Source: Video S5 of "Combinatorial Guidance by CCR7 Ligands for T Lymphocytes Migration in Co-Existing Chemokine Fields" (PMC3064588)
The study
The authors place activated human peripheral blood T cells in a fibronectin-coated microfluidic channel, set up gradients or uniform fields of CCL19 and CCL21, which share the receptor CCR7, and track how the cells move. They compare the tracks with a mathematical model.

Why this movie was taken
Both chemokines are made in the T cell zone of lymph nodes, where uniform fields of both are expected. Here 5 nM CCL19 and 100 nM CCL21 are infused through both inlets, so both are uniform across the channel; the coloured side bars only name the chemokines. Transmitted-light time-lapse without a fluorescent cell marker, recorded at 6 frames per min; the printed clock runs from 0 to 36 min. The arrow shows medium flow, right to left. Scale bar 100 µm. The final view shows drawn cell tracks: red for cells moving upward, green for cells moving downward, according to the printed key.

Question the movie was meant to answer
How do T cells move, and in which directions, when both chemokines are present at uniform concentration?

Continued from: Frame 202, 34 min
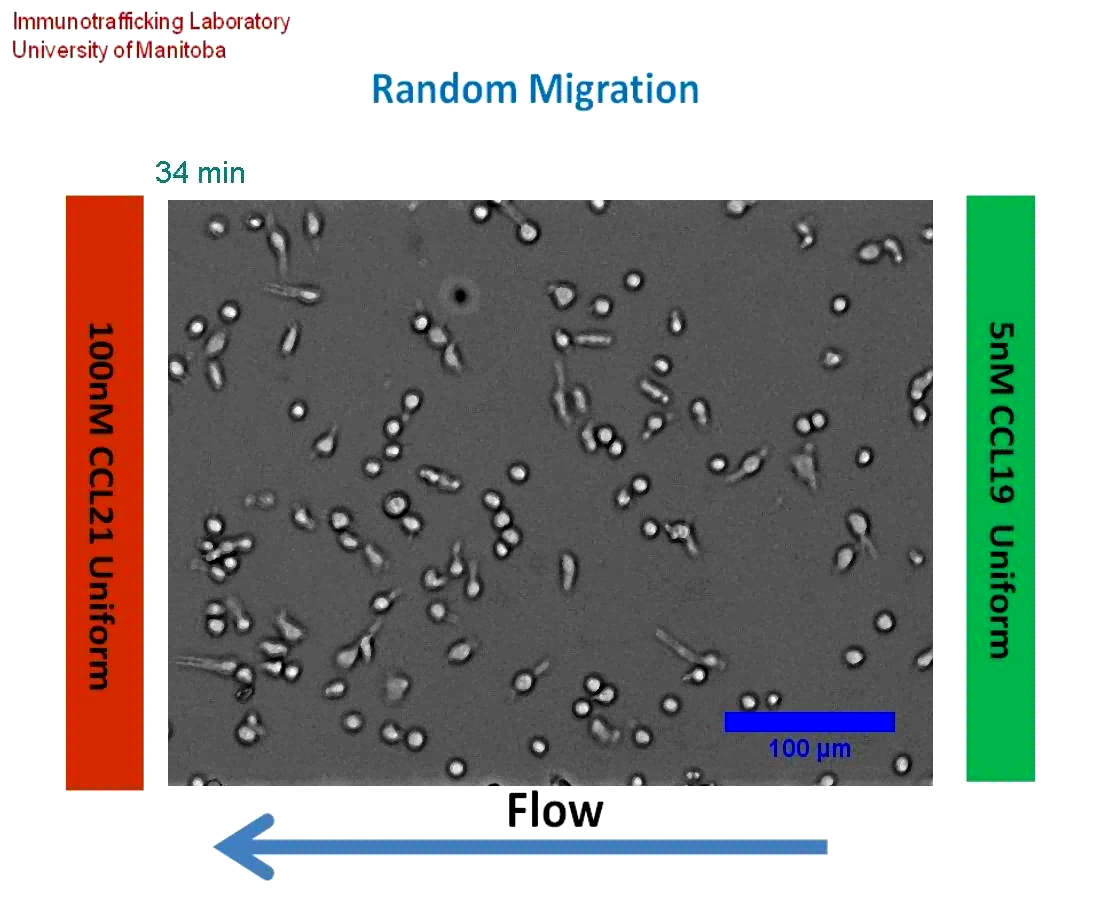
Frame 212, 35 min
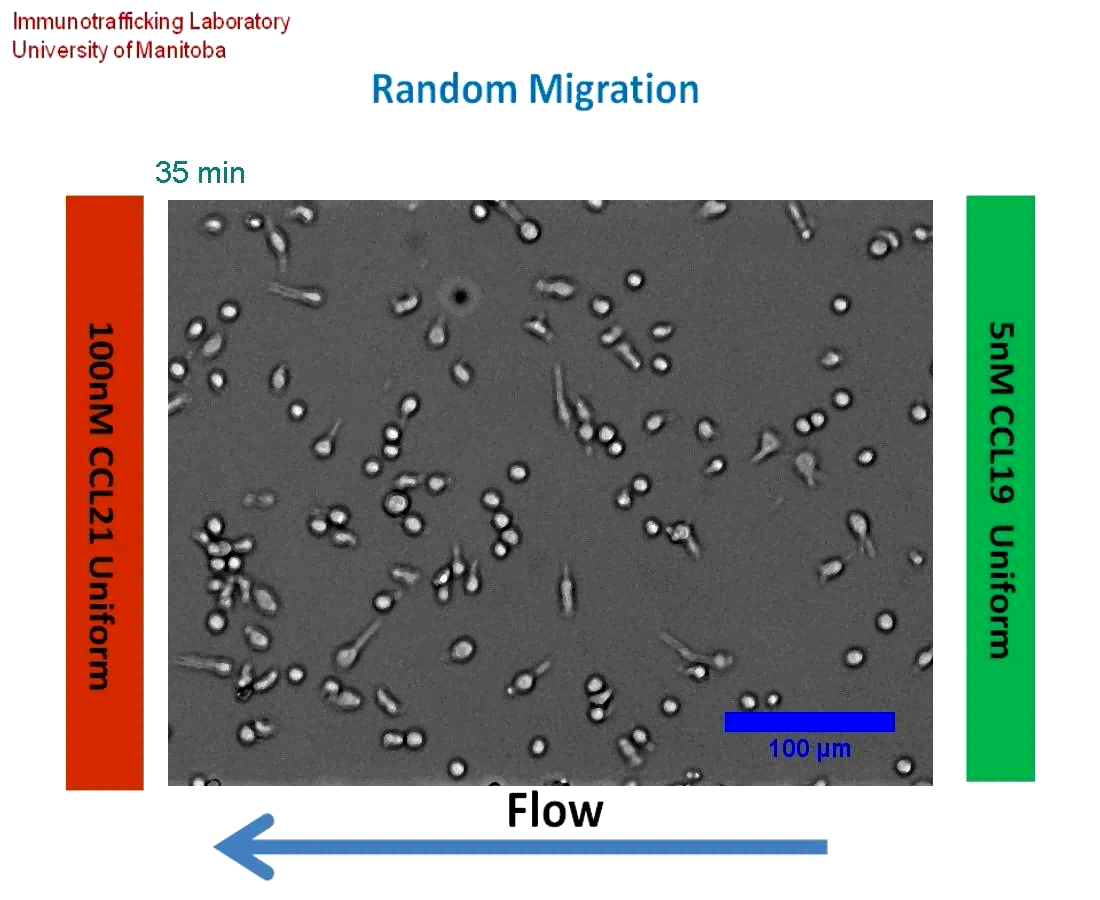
The T cells are still dispersing on headings of their own at about 35 minutes, so crawling goes on under constant CCR7 ligand without visible alignment. At upper centre, two touching cells separate in opposite senses, one some 15–20 µm obliquely downstream, the other about 10 µm upstream. In the trio left of them, the middle cell stays while its neighbours leave in roughly opposite directions. Weak contacts probably yield to each cell's own actin front.

Left of centre, an elongated cell advances steadily upstream and across the flow by more than 20 µm. The flat cell lower down, probably the one that recently polarised, travels about 25 µm downstream and abuts a neighbour. Such similar distances make drag an unlikely main driver, though a small bias cannot be excluded by eye.

A cell also slips off another's strand, leaving about 30 µm of it attached; this strand and two other long ones persist, so rear release remains uneven.

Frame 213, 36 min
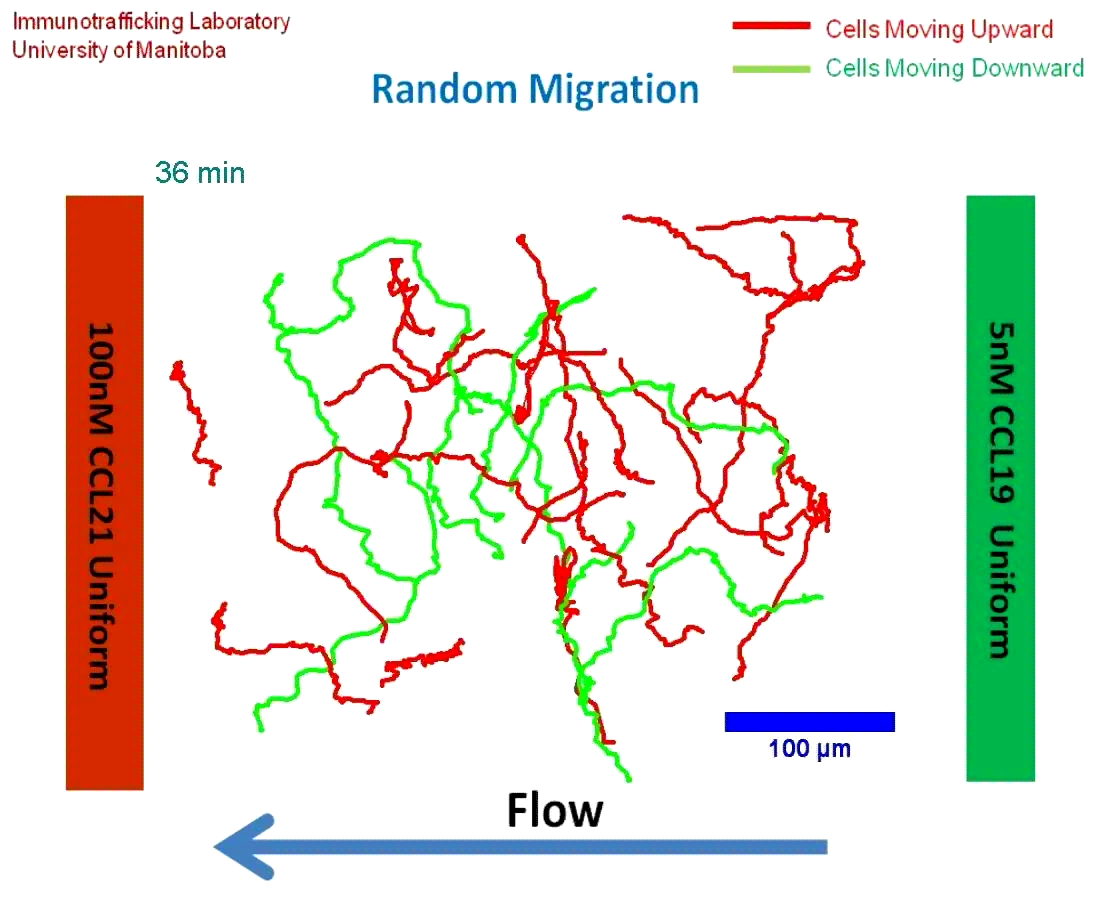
Over the whole recording, the tracked T cells explore the channel by what looks like a persistent random walk: they keep a heading for a while, then turn. The summary tracks run in many directions and include long, fairly straight stretches, wide arcs and hooks, and some extend well over 100 µm. Tight tangles mark places where cells dwelt or jittered, consistent with the stalls and tethering seen earlier. Uniform CCR7 ligand gives no spatial cue, so turns probably come from internal competition between actin fronts, adhesion and contacts.

More tracks are keyed upward than downward, but the sample is small and selected; across all moving cells followed through the recording, the two cross-flow senses do not differ clearly. Along the flow there is a weak lean: 109 of 177 displacements over 15 µm end downstream. Drag on loosely held cells could cause it. So could integrin use: T cells gripping mainly through VLA-4, with a well-stuck rear, tend to crawl downstream on VCAM-1 (PMC10651737), and VLA-4 also binds fibronectin. Without a ligand-free control, the movie shows only that crawling is compatible with the ligands. In lymph nodes, such wandering is thought to help T cells scan dendritic cells (PMC8033042).

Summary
T cells on fibronectin probably crawl by pushing out an actin-rich front, gripping through integrins and pulling in the rear with myosin. CCL19 and CCL21 both act through CCR7; uniform ligand can stimulate the cells but gives them no direction. At 0 min many cells were already polarised along different axes, while others were round. From 1 min, polarised cells crawled with, against and across the flow. In any two minutes only about a fifth of the followed cells moved more than 8 µm; these had a median near 6–7 µm/min throughout, and the clearer journeys ran at about 10–15 µm/min. Polarity stayed changeable: one cell narrowed a split front onto one side (10–12 min) but then rounded and slipped back toward its tail (12–14 min), a long-stationary round cell became polarised (16–19 min), and another cell swung its axis smoothly by nearly 40 degrees (23–25 min). Rear release was uneven. Some tails let go within seconds to a minute, including one that swung downstream and was drawn in (23–25 min), while others stayed bound for many minutes. One body travelled along its strand to the fixed tip and rounded up (19–23 min). Contacts formed and broke throughout. Some round cells came and went, probably with the flow. The tracks at 36 min run in many directions.

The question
The movie answers this largely. Many T cells crawl when both chemokines are uniform, each keeping a heading for minutes and then turning, with no strong shared direction. The intervals at 1, 19 and 30 min show this best, with cells moving in opposing or crosswise directions, and the 36 min tracks show straight stretches, arcs and tangles. This looks like a persistent random walk.

It is not perfectly unbiased. More drawn tracks are keyed upward, but following all moving cells gives no clear difference between the two cross-flow senses. Along the flow, 109 of 177 displacements over 15 µm ended downstream, a weak lean that may reflect drag on loosely held cells or the integrins in use. Upstream journeys remained common, so drag is not the main driver. Nor can the movie show that chemokine drives the crawling, since there is no ligand-free control. In the same paper's movie of uniform CCL21 alone, moving cells had a similar median speed, so this mixture shows no obvious change in speed; one movie of each cannot settle that.

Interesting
1. Some cells stay tethered by long strands. One near the lower right is present at 0, 10, 21 and 30 min, and its body still spreads a foot at 32 min, while other strands shorten or release. Local integrin adhesions may outlast contraction. I am confident of the persistence but unsure of the cause, and which end is the front is sometimes unclear. Image actin, myosin and integrin, vary fibronectin density and inhibit myosin.

2. Motility differs under the same bath: some round cells hold still for long periods, yet a few polarise. This could reflect CCR7 level, activation state or chance symmetry breaking. I am confident of the difference, not its source. Label surface CCR7, track cells for longer, and compare with ligand-free medium.

3. Moving cells lean weakly downstream. On other surfaces, T cells go upstream when LFA-1 grips ICAM-1 and downstream when VLA-4 grips VCAM-1 with the rear attached (PMC10651737); fibronectin also engages VLA-4, and many cells here have bound tails. I hold this moderately for the lean and weakly for the cause. Vary the flow speed, stop the flow, and block VLA-4.

